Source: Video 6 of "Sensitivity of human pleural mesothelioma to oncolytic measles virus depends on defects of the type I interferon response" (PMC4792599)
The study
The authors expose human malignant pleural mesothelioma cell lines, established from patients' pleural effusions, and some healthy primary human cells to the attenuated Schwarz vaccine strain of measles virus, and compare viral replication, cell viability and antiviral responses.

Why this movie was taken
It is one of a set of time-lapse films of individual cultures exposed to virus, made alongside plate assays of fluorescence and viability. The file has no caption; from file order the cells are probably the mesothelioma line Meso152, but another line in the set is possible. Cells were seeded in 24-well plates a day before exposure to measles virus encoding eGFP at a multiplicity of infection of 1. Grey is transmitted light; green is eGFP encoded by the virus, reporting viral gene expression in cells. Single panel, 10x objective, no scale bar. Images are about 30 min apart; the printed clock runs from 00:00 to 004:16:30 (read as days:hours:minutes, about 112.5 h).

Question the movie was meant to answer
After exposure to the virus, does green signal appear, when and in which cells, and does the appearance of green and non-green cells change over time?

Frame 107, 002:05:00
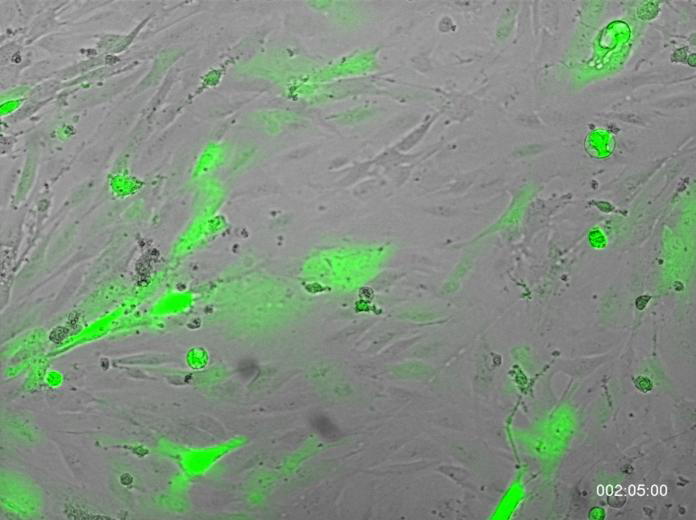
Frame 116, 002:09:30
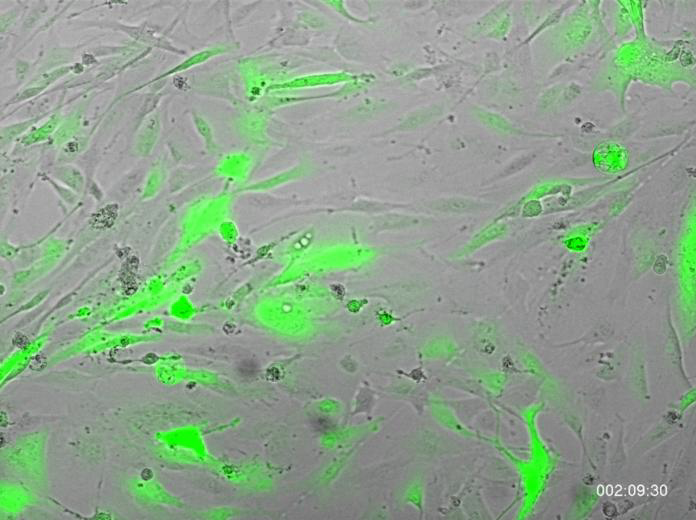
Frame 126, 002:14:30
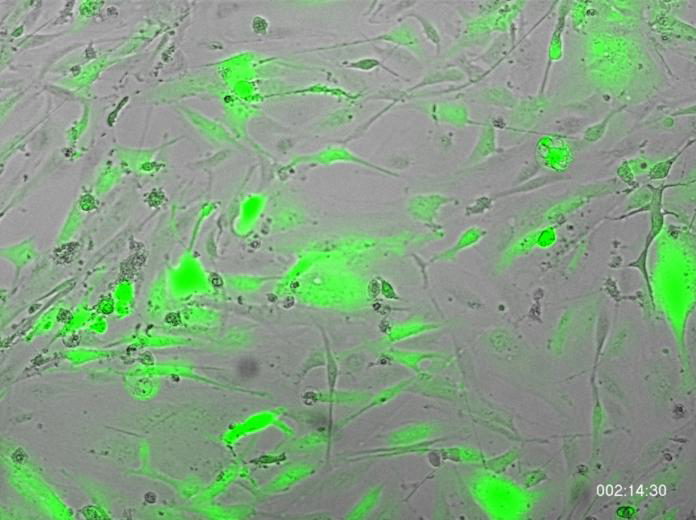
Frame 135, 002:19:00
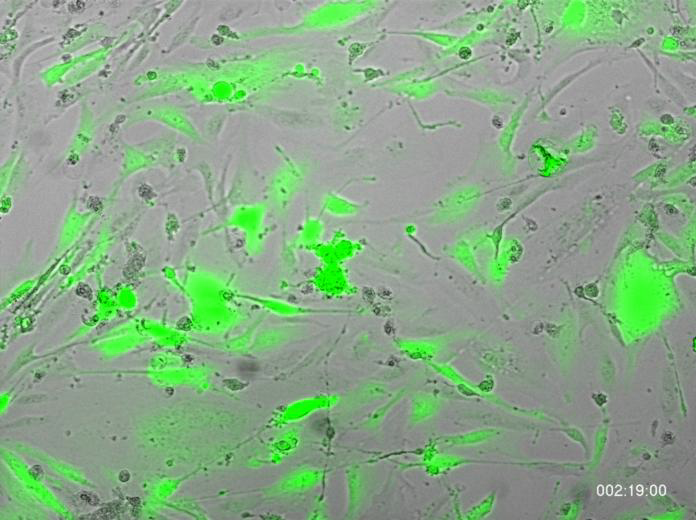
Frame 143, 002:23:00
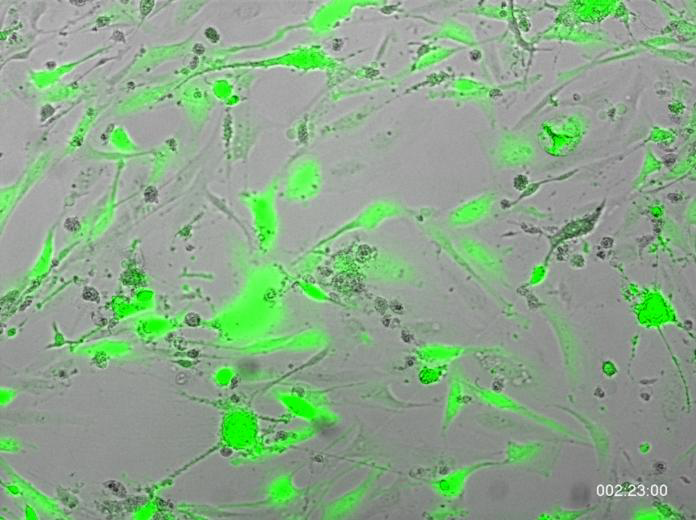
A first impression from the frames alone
A slowly inflating eGFP-filled balloon lasts about 14 h, then remains as a pale ring. The notes do not follow this object. At 53:00 a small, bright, granular sphere sits here. In the sampled frames to about 67:30 it becomes visibly larger, smoother and dimmer, with a smaller dark-rimmed body inside, while an eGFP-positive spindle lies against it. By 70:30 to 71:00 only a pale ring remains nearby. The tracked terminal balloons in the notes (for example 77:30 to 79:00) inflate and empty in one to two hours. Slow swelling with dimming suggests a sealed membrane taking in water and diluting eGFP. The object could be a swollen dying cell, a huge bleb still attached to the living spindle, or a cell-in-cell structure. That would be a different route to membrane loss from fast ballooning.

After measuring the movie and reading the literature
One infected cell swells, then suddenly loses green
One tumour cell making the measles-virus green reporter rounded up, swelled within about seven hours around a green-poor interior, held that size for about ten hours and then lost its green signal within about an hour; the cause was not tested.

What cannot be tested comes first. There is no membrane dye, nuclear label, fluid tracer or uninfected film of this line, so the cause, the origin of the vacuoles and rupture itself remain inference. The full sequence was seen in one cell.

That cell is real. A flat, faintly green cell contracts at frames 104-105 and is a tight sphere at 106. It drifts and returns at 108-109, where identity is inferred. It meets the green spindle only later, so it is not a bleb of it. Diameter rises from about 20 to 32-36 px by frame 119 and then stays level for about 10 h. Mean green falls while green times area stays roughly level, though early saturation could hide slow leakage. Green drops from 53k to 14k between frames 139 and 140, and the sphere is gone by 141-142. Drift out of view is a remaining alternative for the end. The later pale ring is about 12 px wide, so it is not the emptied outer shell.

The "eGFP-filled balloon" needs correcting. Outer green equals or exceeds central green in 16 of 19 frames, against 1 of 84 other round green objects. With vacuoles visible in transmitted light from frame 109, swelling around green-poor compartments is the simplest reading. The inner body could be the nucleus, a vacuole or, less likely, an engulfed cell.

A second sphere in the same film is only a partial match. It has vacuoles and grows moderately (about 30 to 36 px by mask, more by eye), but its green is brightest centrally, with ratios of 0.46-0.76, against my reading of the first cell as a general pattern. It appears to contract at 151-155 (by eye), and a compact sphere keeps most of the green until the end. Thus 1 of 2 swollen cells lost its green.

None of three infected films of other lines gave a clear repeat, but the detector also misses the target, so absence is weak.

The paper's passages searched, Figures 1 and 2 and the supplement give population curves, death kinetics and syncytia. Supplemental figure 1 plots mean green per field from these films, without single cells. The closest paper opened describes drug-induced vacuolated cells that round, detach and rupture. What remains is a timed single-cell example of a familiar form of swelling, of modest interest.

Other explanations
1. Even dilution in a uniformly eGFP-filled sealed balloon (first reader): about 10%. For: dimming with a level total. Against: ratio >=1 in 16 of 19 frames, 1 of 84 controls. Dilution of the remaining cytosol alongside vacuoles is not excluded.
2. Bleb of the spindle: under 5%. Against: separate at 106-109, contact only from about 112-117.
3. Inner body is an engulfed cell: about 15%. For: round, green-poor region with moving granules. Against: no engulfment seen; nucleus with nucleoli or vacuole fits. Untested.
4. Several spheres: about 5%. Weak link is 107-109 only.
5. Final loss is drift or defocus, not emptying: about 20%. Against: a faint outline remains at the same place at 140 with little green. For: object gone by 141-142.
Rivals 3-5 are not exclusive of the best reading's swelling phase.

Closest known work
Nearest paper opened: PMC3118192 (passages), drug-induced methuosis in glioblastoma. Same: vacuolated cells round, detach and rupture. Differs: drug rather than virus, many cells, vacuole origin traced. What is left as new is only a single-cell timing in a measles-infected mesothelioma culture; methuosis itself is not shown here.
Abstracts only, not opened: PMC4116530 (necrotic death with ATP depletion in measles-infected lung cancer cells); PMC5363721 (oncolytic adenovirus, non-apoptotic membrane disruption); PMC7212415 (fish virus, lysosomal vacuolation and death); PMC11393741 (oncosis review).

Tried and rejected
First circle fit failed on several frames; path-penalised fit added. First tracker gave no output. Second tracker finds only isolated spheres and missed the target; its growing track in s008 (220-241) is a solid green cell beside debris and other s008 candidates are spread cells. Dark-rimmed or vacuolated cells in s006 (166-212) and s004 (166-221) showed no matching slow growth by eye; s008 spheres lasted a few frames or respread. A large sphere in s011 (about 216-222) is non-green and appears to divide. The idea that the second cell repeats the green-poor centre was tested and rejected. A measured contraction of the second cell failed because the mask merges with its neighbour from 149.

